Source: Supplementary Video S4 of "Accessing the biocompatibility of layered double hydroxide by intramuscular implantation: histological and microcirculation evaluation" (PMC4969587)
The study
The authors implant small compacted tablets (5 mm wide, 2 mm thick) of layered double hydroxide, either magnesium/aluminium or zinc/aluminium with chloride, between the abdominal wall muscle layers of adult female Wistar rats, and examine the surrounding tissue 7 and 28 days later by histology and live imaging of small vessels. Sham-operated rats without tablets are the controls.

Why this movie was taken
It is the zinc/aluminium (Zn2Al-Cl) case at 28 days after implantation. Muscle over the tablet is filmed in the living, anaesthetised rat by Sidestream Dark Field (SDF) videomicroscopy, using pulsed, polarised green LED light. No dye or label is used; in this method haemoglobin absorbs the green light, so red blood cells appear dark on a grey background. Single greyscale panel, recorded in real time; the frame interval is not stated. Each frame covers about 1 mm2 of tissue with muscle microvessels; there is no scale bar or clock.

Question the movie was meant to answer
What do the microvessels and the blood flow in them look like in muscle over this implant at 28 days?

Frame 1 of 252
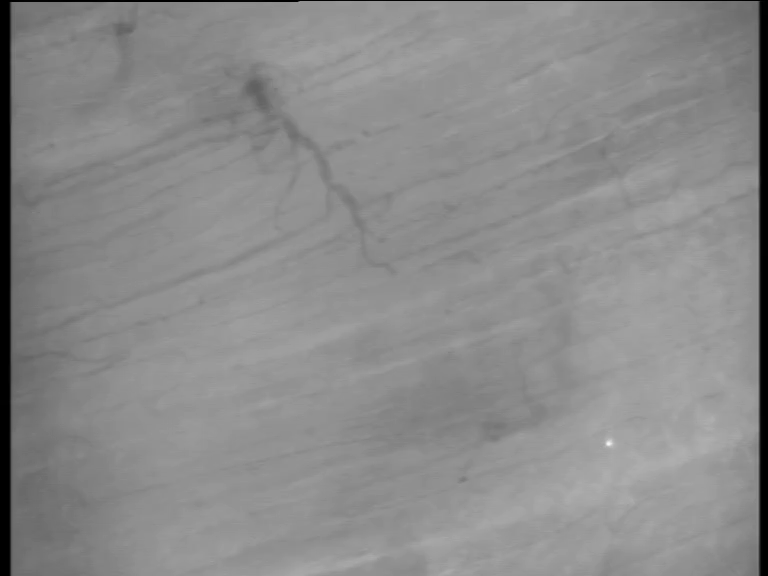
Abdominal wall muscle is fed by arterioles that branch down to capillaries running along the muscle fibres, where red cells release oxygen before venules collect them. Because only haemoglobin gives the contrast, a vessel shows here only where it holds red cells; its wall and plasma do not. The movie asks whether this network still carries blood after 28 days above a Zn2Al-Cl tablet, which could have provoked inflammation, fibrosis, new vessel growth or stasis.

At this moment the muscle holds blood-filled vessels. Fine capillaries follow the oblique fibre direction, and one larger, slightly winding vessel crosses the fibres, tapering away from a dark, blurred end where it probably dives into deeper tissue. It gives off slender side branches that appear to join the capillary bed, so it is either a terminal arteriole or a collecting venule; flow direction would decide, and a still frame cannot give it. Some capillaries look broken into short segments, which may be plasma gaps between red cells or vessels leaving the focal plane. The tissue farther from this trunk shows fewer sharp vessels, and a diffuse dark patch there is probably deeper blood, though a small leak cannot be excluded. The capillaries keep an orderly, fibre-aligned layout, without an obvious dense tangle of new vessels.

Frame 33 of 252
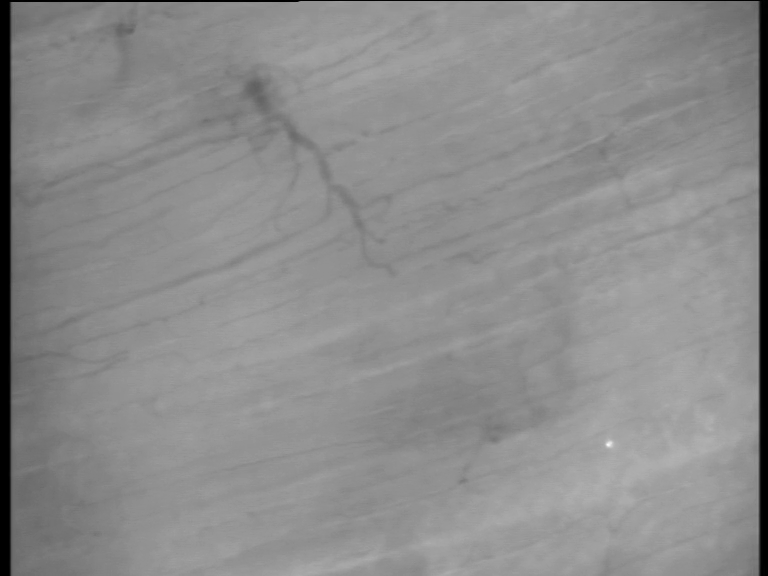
Red cells are flowing toward the trunk, so the trunk is most likely a collecting venule that drains this muscle. The clearest tracer is a plasma gap in the wavy capillary beyond the trunk's thin end: it starts beside the wavy bend and slides steadily along the capillary toward the trunk, with red cells refilling the bend behind it. That is why the bend, broken off in the first frame, now forms a continuous wavy line. If a frame spans 1 mm², the gap moves about 2.7 µm per frame.

A paler stretch in one of the parallel fibre-aligned vessels near the trunk's deep end also moves toward the trunk, and within the trunk faint streaks run from the thin end toward the dark, deep end. Blood therefore seems to gather from the capillaries and leave into deeper tissue.

The trunk stays about 16 µm wide, without visible vasomotion. Other fine branches look more continuous than at first, partly because the first frame is softer. The diffuse dark patch does not spread, which favours deeper blood over an active leak.

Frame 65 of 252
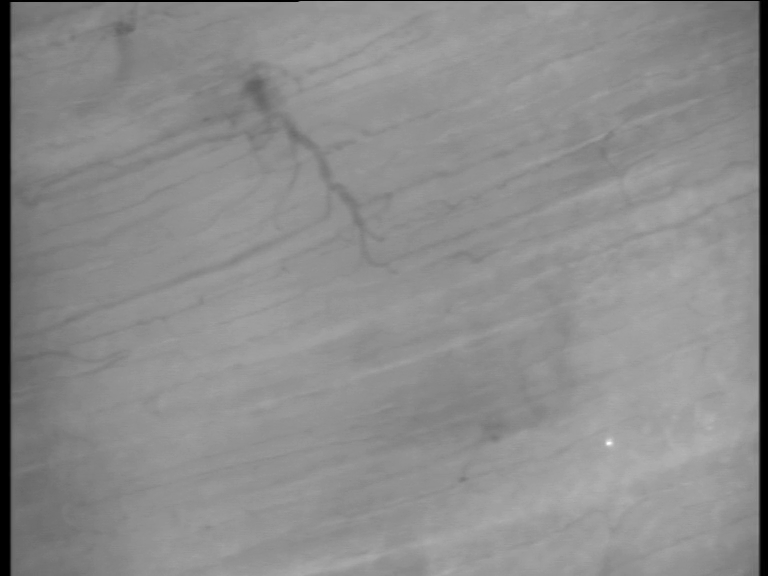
The muscle keeps draining toward the trunk. The gap in the wavy capillary completes its run toward the trunk, and in the inner of the two parallel fibre-aligned vessels near the trunk's deep end a pale, cell-poor stretch travels toward the trunk at roughly 3.5 µm per frame, if a frame spans 1 mm². A long capillary reaching the upper trunk carries a closely spaced train of red cells the same way at a similar speed. Speeds differ widely between neighbours: in a capillary leading to the small loops beside the deep end, a gap creeps at about 0.5 µm per frame.

At the trunk's thin end the bend stays filled, but a small gap has just opened between it and the short dark stub that feeds it, so cell-poor blood is arriving there.

A second drainage point lies beside the diffuse patch. Red cells approach the dark spot at the end of the patch's short vessel from both directions along a fibre-aligned capillary, so the spot is a confluence and the short vessel probably carries blood down into the patch. That supports deeper vessels over leaked blood. The trunk's calibre does not change.

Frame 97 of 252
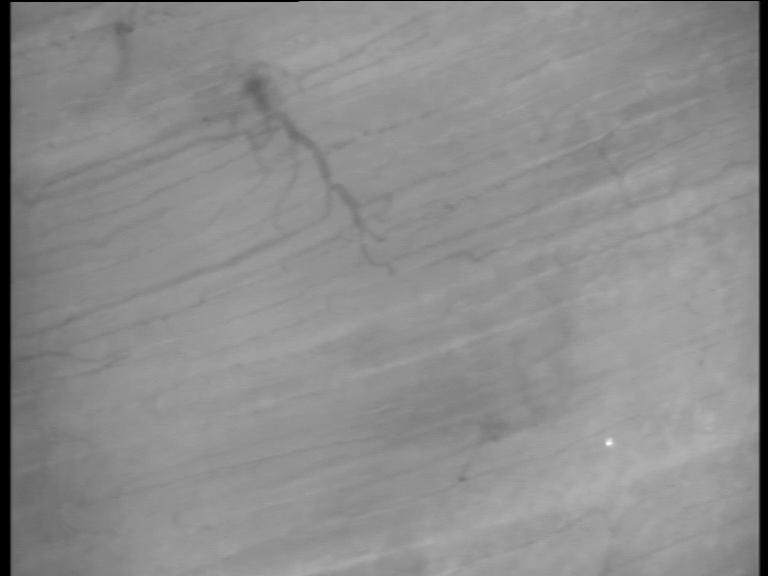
A plasma gap is travelling through the junction at the trunk's thin end. It enters the bend from the short stub, moves around the curve at roughly 2 µm per frame (if a frame spans 1 mm²), and now lies just below the trunk, with red cells refilling the bend behind it. The pale break is therefore a moving stretch of cell-poor blood, not a blockage or a loss of focus, and it shows blood entering the trunk from the capillaries, as in a venule.

A second, longer gap appears in the capillary that reaches the trunk through the hairpin-shaped branch. It comes in from far along the fibres and is also heading for the trunk, at about 4 µm per frame. The beaded capillary beside the trunk's upper part carries a train of separate red cells moving the same way. In capillaries generally, cells travel in single file and their spacing varies with how they divide at branch points, so such gaps need no injury.

The trunk's calibre does not change, and the diffuse patch keeps its borders.

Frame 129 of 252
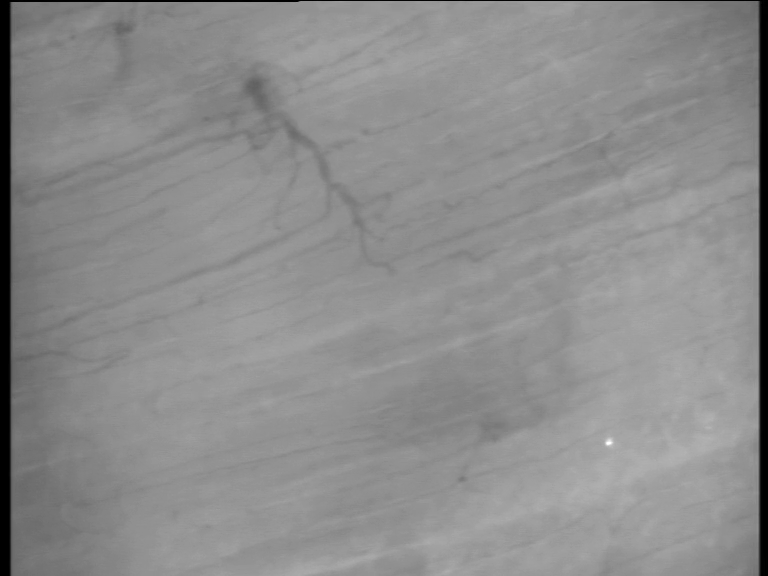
Red cells refill the curved vessel at the trunk's thin end from the capillary side as its plasma gap passes into the trunk. The gap then drifts along the trunk's thin part toward the deep end, so it was carried by flow through the junction. This confirms drainage into the trunk, which behaves as a collecting venule.

The longer gap in the hairpin branch's capillary keeps coming the same way. It covers over 100 µm in this interval if a frame spans 1 mm², about 4 µm per frame, with red cells closing in behind it.

Flow is slower now in several vessels feeding the trunk. Cells in the long capillary to its upper part move at about half their earlier speed, and cells in the trunk's thin part move slowly too. The trunk keeps its calibre, so the slowing probably comes from upstream supply or downstream pressure; neither is visible here.

The neighbouring side branch becomes thinner and paler, so it probably receives fewer red cells for the moment. The diffuse patch does not spread.

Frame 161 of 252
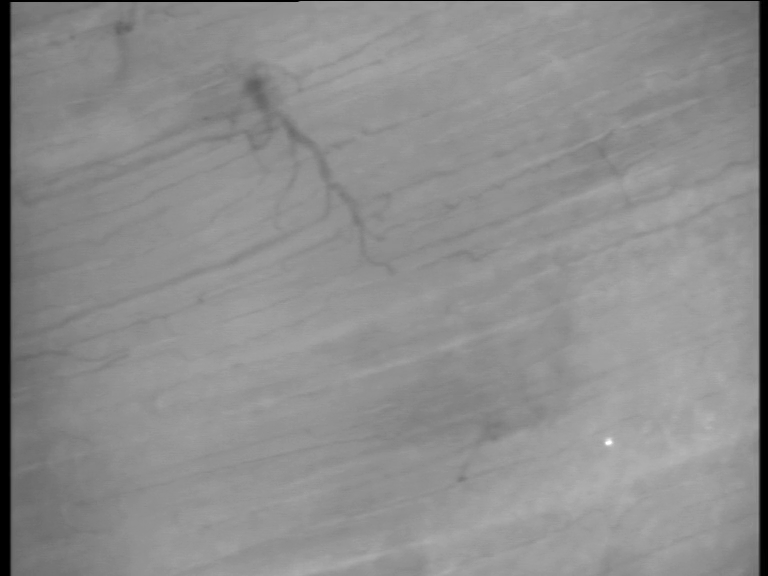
Flow into the trunk is speeding up again. The plasma gap that entered it earlier accelerates along it toward the deep end, as expected where side branches add blood to a collecting venule. Red cells in the long capillary reaching the upper trunk also return toward their earlier speed.

The long gap in the hairpin branch's capillary now reaches the trunk: the branch's upper arm pales strongly as the gap goes through, then refills. The short side branch nearby also varies, fading until little but the dark dot at its tip stands out and then recovering in part, as uneven red-cell arrival would give.

At the same time the outer of the two parallel vessels near the trunk's deep end begins to lose red cells, starting at its far end. A pale front has set off along it toward the trunk, while the inner vessel beside it stays dark, so this is a change in the blood delivered and not a shared loss of focus.

The forked capillary farther along the fibres is clearer. The trunk keeps its calibre and the patch does not spread.

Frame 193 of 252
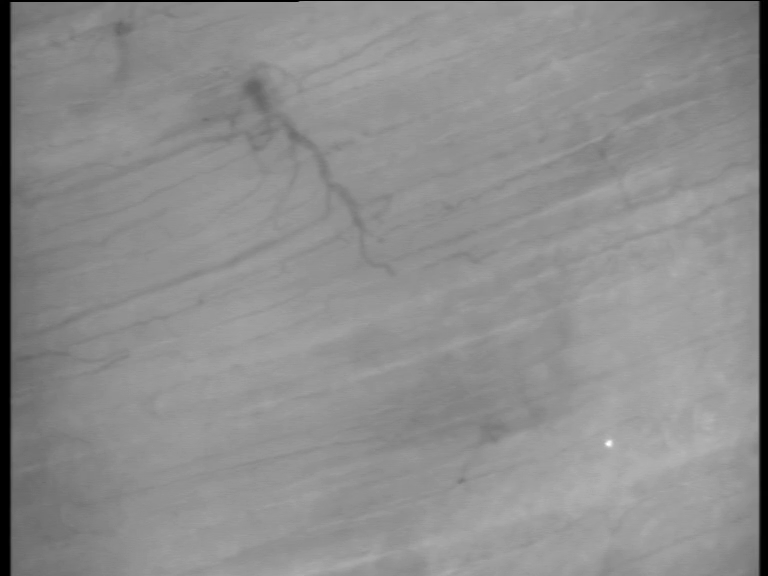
The outer of the two parallel vessels near the trunk's deep end is emptying of red cells. A pale front moves along it toward the trunk at about 4 µm per frame, if a frame spans 1 mm², covering roughly 120 µm here, and the vessel behind it stays faint. The inner vessel a short distance away remains dark, so defocus cannot explain this. Faint streaks still travel along the pale stretch, so cell-poor blood keeps flowing in it; the vessel is neither blocked nor collapsed as far as can be seen. An upstream branch probably now sends its red cells elsewhere.

Flow elsewhere continues to quicken: cells in the long capillary to the upper trunk move more than twice as fast as at their slowest. The very slow gap in the capillary beside the trunk's deep end finally reaches the small loops there, so these loops probably pass blood toward the trunk.

The short side branch is well filled at first and then pales late on, leaving the dark dot at its tip. The curved vessel stays full, the trunk keeps its calibre, and the patch does not spread.

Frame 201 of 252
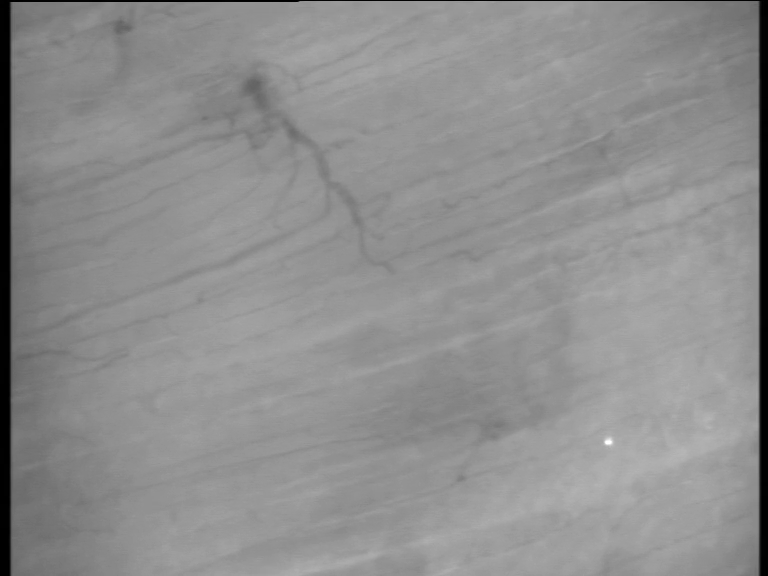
Cell-poor blood keeps advancing toward the trunk in two tributaries. In the outer parallel vessel the pale front moves closer to the trunk's deep end, and the stretch behind it remains faint while the inner vessel stays dark. In the hairpin branch's upper arm a new pale stretch arrives just beside the trunk, although the rest of the junction does not pale with it. Uneven supply of red cells explains these separate changes better than a general focus shift.

Red cells in the long capillary to the upper trunk still move trunkward, at nearly 6 µm per frame if a frame spans 1 mm², and streaks in the trunk run toward its deep end. The curved vessel at the thin end stays filled, and the long fibre-aligned vessel that drains through the side branch remains continuous.

The intermittent side branch is still faint, with no clear recovery. The trunk keeps its calibre, and the patch keeps its borders without sign of a leak.

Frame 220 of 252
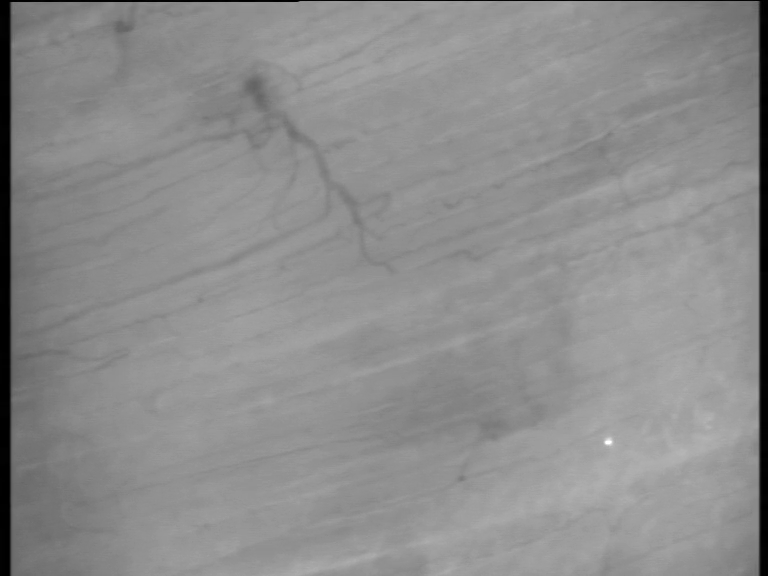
The outer parallel vessel's pale front nears the trunk's deep end, so almost its whole visible length now carries few red cells. Its inner neighbour keeps a dense column, so the loss is confined to one feeding path. Streaks still move through the pale vessel, which argues against stasis.

At the thin end, the pale stretch in the hairpin branch passes into the trunk and red cells refill the upper arm behind it, so the whole bend can be traced again; slightly better focus may help with the bend itself. The curved vessel joining the trunk stays filled throughout, and the intermittent side branch remains faint.

The trunk keeps its calibre, and red-cell patterns in it run toward the deep end at several micrometres per frame, if a frame spans 1 mm². Cells in the long capillary to its upper part also stay fast. Drainage is therefore brisk even though one tributary is cell-poor. The diffuse patch does not spread.

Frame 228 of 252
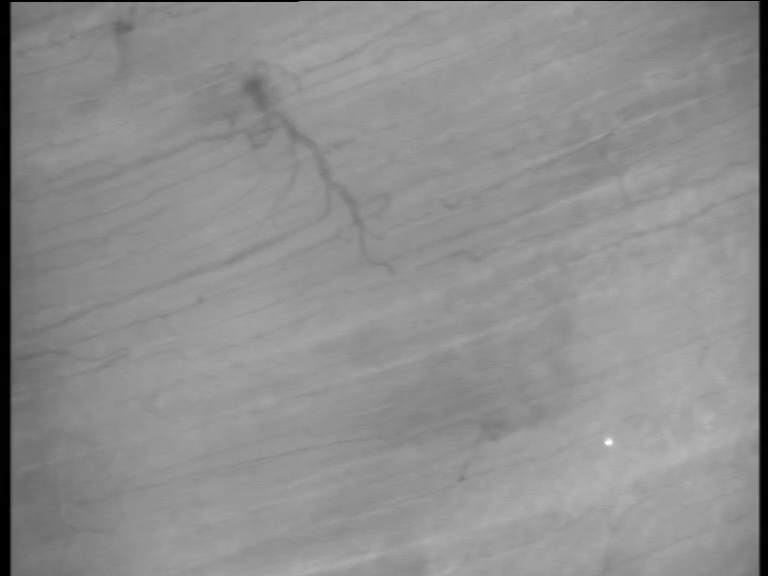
The pale front has reached the trunk end of the outer parallel vessel, which is now faint along its whole visible course. Sparse streaks keep moving through it toward the trunk at about 4 µm per frame, if a frame spans 1 mm², so it still conducts blood that carries few red cells. The inner vessel beside it stays dark.

Flow is fast elsewhere. Red-cell patterns in the trunk run toward its deep end at roughly 9 µm per frame, and cells in the long capillary to its upper part move at over 5 µm. Beside the diffuse patch, cells hurry along the fibre-aligned capillary into the dark confluence spot at about 12 µm per frame.

The curved vessel at the trunk's thin end and the hairpin branch remain filled, and the side branch between them is still faint. The trunk neither narrows nor empties, and the patch does not spread, so nothing suggests an obstruction or leak.

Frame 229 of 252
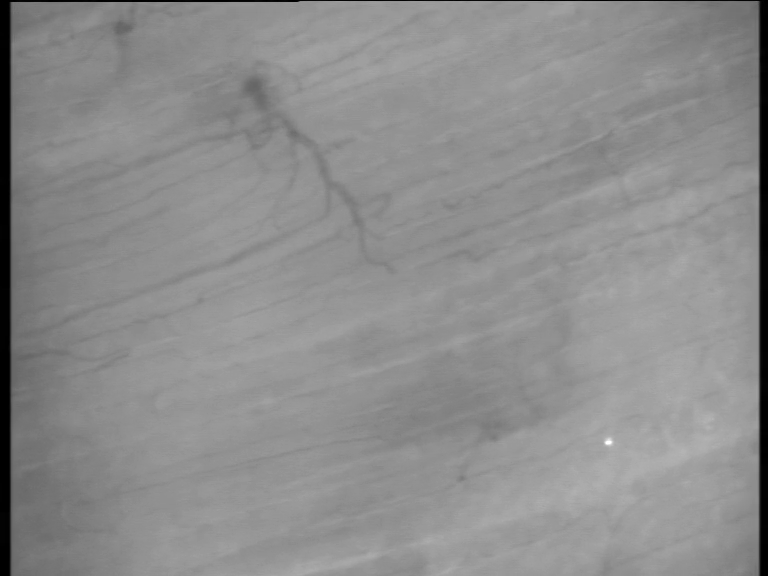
Red cells move on by only a few micrometres in this single frame step, so the layout of the blood supply does not change. Even over so short a time, faint cell patterns in the trunk match best when displaced toward its deep end, and those in the capillary beside the diffuse patch match best when displaced into its confluence spot. Flow therefore continues in the draining direction, although one step gives only a rough speed.

The curved vessel at the trunk's thin end and the hairpin branch remain filled, the trunk neither narrows nor empties, and the outer parallel vessel stays cell-poor. Any small differences in the diffuse patch are probably slight focus or tissue shifts, and its borders hold.

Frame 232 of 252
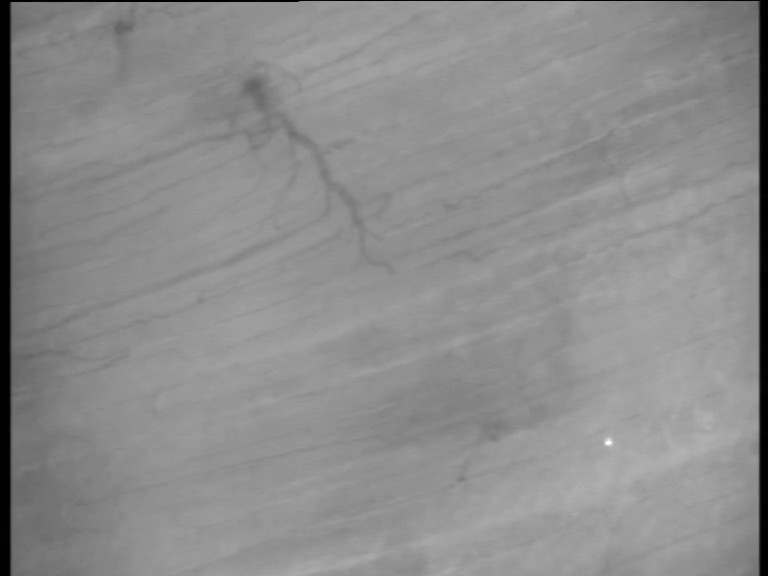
The muscle keeps draining steadily over these few frames. Cell patterns in the trunk and in the long capillary to its upper part continue toward the deep end, and sparse cells still pass along the pale outer parallel vessel. The trunk keeps its calibre and full red-cell column, the curved vessel at its thin end remains joined, and no new plasma gap appears there.

The inner parallel vessel and the long vessel that joins the trunk through its curved side branch also stay filled. The short vessel beside the diffuse patch shows no clear change, and the patch keeps its borders.

A dark spot on a fine capillary below the long side-branch vessel holds its position throughout. It is probably where the capillary bends into deeper tissue or meets another, because passing red cells would have moved on.

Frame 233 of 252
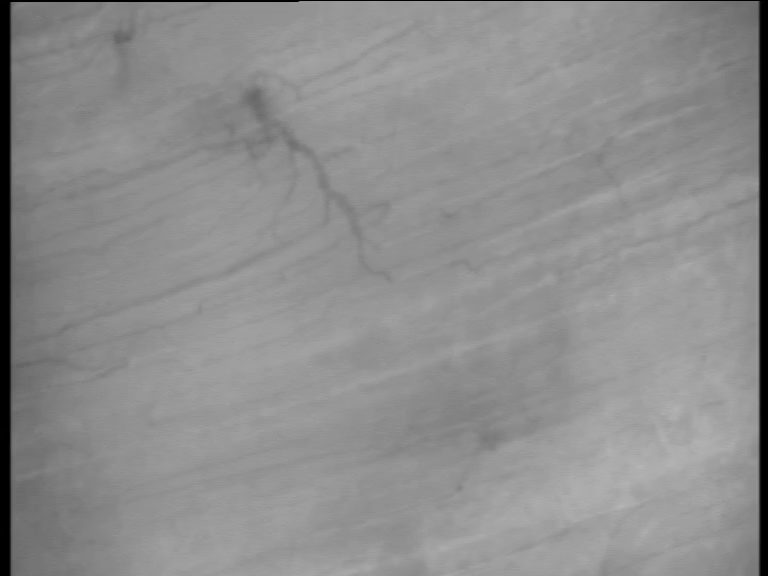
The muscle itself moves in this single frame step, carrying its vessels with it. The trunk, the small vessel beyond its deep end and the short vessel beside the diffuse patch all shift the same way across the fibres, by about 14 µm if a frame spans 1 mm². The displacement is nearly equal across the field, so the sheet slides almost as one piece. A breath or small muscle contraction could do this, as could a probe movement; blood flow could not.

Fine capillaries soften everywhere at once, as movement during exposure or a different focal plane would cause, while the forked capillary crossing the fibres becomes better outlined. A change of plane is therefore probably part of it, and my earlier red-cell explanation for the forked capillary is weakened.

The dark spot on the fine capillary moves with the tissue but becomes less distinct. The trunk stays filled, without clear constriction, and the patch does not spread. One step during such a jump is too short to follow the red cells.

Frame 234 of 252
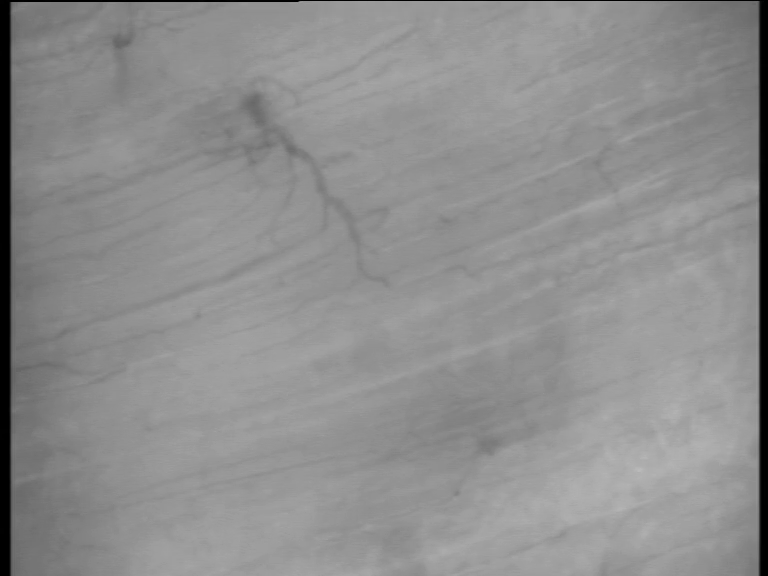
The muscle slides farther in the same direction, adding about 8 µm, so it is now some 22 µm from where it rested, if a frame spans 1 mm². The trunk, the small vessel beyond its deep end and the patch's short vessel travel almost equally across the fibres; only a slight difference along the fibres shows up between the patch and the trunk, so any shear is small. A breath, a muscle contraction or probe movement remain possible causes.

Many fine fibre-aligned capillaries that softened in the previous step are distinct again. Such widespread recovery within one frame fits slowing movement or a changing focal plane better than many capillaries refilling together, and shows that their softening was not a loss of blood. The forked capillary sharpens further, again probably through focus.

The trunk keeps its calibre and red-cell column through the movement, the long fibre-aligned vessel stays filled, and the patch does not spread.

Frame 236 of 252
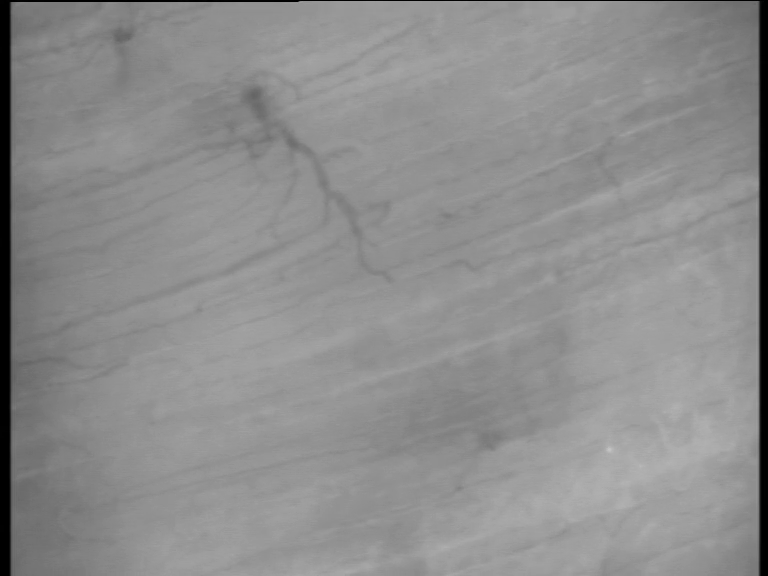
The muscle has reversed and is sliding back toward its starting position. Over these two frame steps it recovers about 9 µm of its displacement, if a frame spans 1 mm², and the trunk's two ends, the small vessel beyond it and the patch's short vessel all return by nearly the same amount. The sheet therefore moves almost as one piece, with at most slight stretching. A quick out-and-back shift suits a twitch, a breath or a nudge of the probe, and their uniformity means a simple camera shift cannot be excluded.

The wavy capillary beyond the trunk's thin end, softened when the movement began, regains much of its length, which fits a shifting focal plane or slowing motion and not refilling.

The trunk keeps its red-cell column without clear narrowing, the curved vessel stays joined to it, and the patch does not spread. The outer parallel vessel remains pale, as before the movement, so the slide neither caused nor relieved its shortage of red cells.

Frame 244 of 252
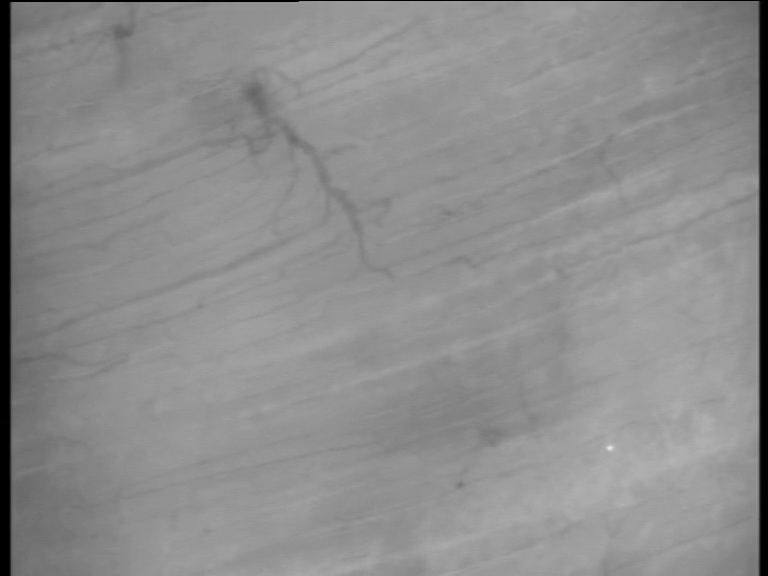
The muscle pauses away from its starting position and then moves off again. The return slide stops within two frames, leaving the tissue held about 11 µm from rest, if a frame spans 1 mm², and only in the last step does it set off toward rest again. The trunk's two ends and the patch's short vessel share this motion almost equally. A hold between two moves suits a breath, a sustained contraction or probe pressure, which cannot be told apart.

Red cells keep flowing meanwhile. Once the tissue movement is accounted for, cells in the long capillary to the upper trunk and sparse cells in the pale outer vessel still travel toward the trunk at about 4 µm per frame, and streaks in the trunk still run toward its deep end. The movement has not stopped drainage.

The spot at the end of the patch's short vessel becomes distinct again, probably through focus. The trunk keeps its calibre, the curved vessel stays joined to it, and the patch does not spread.

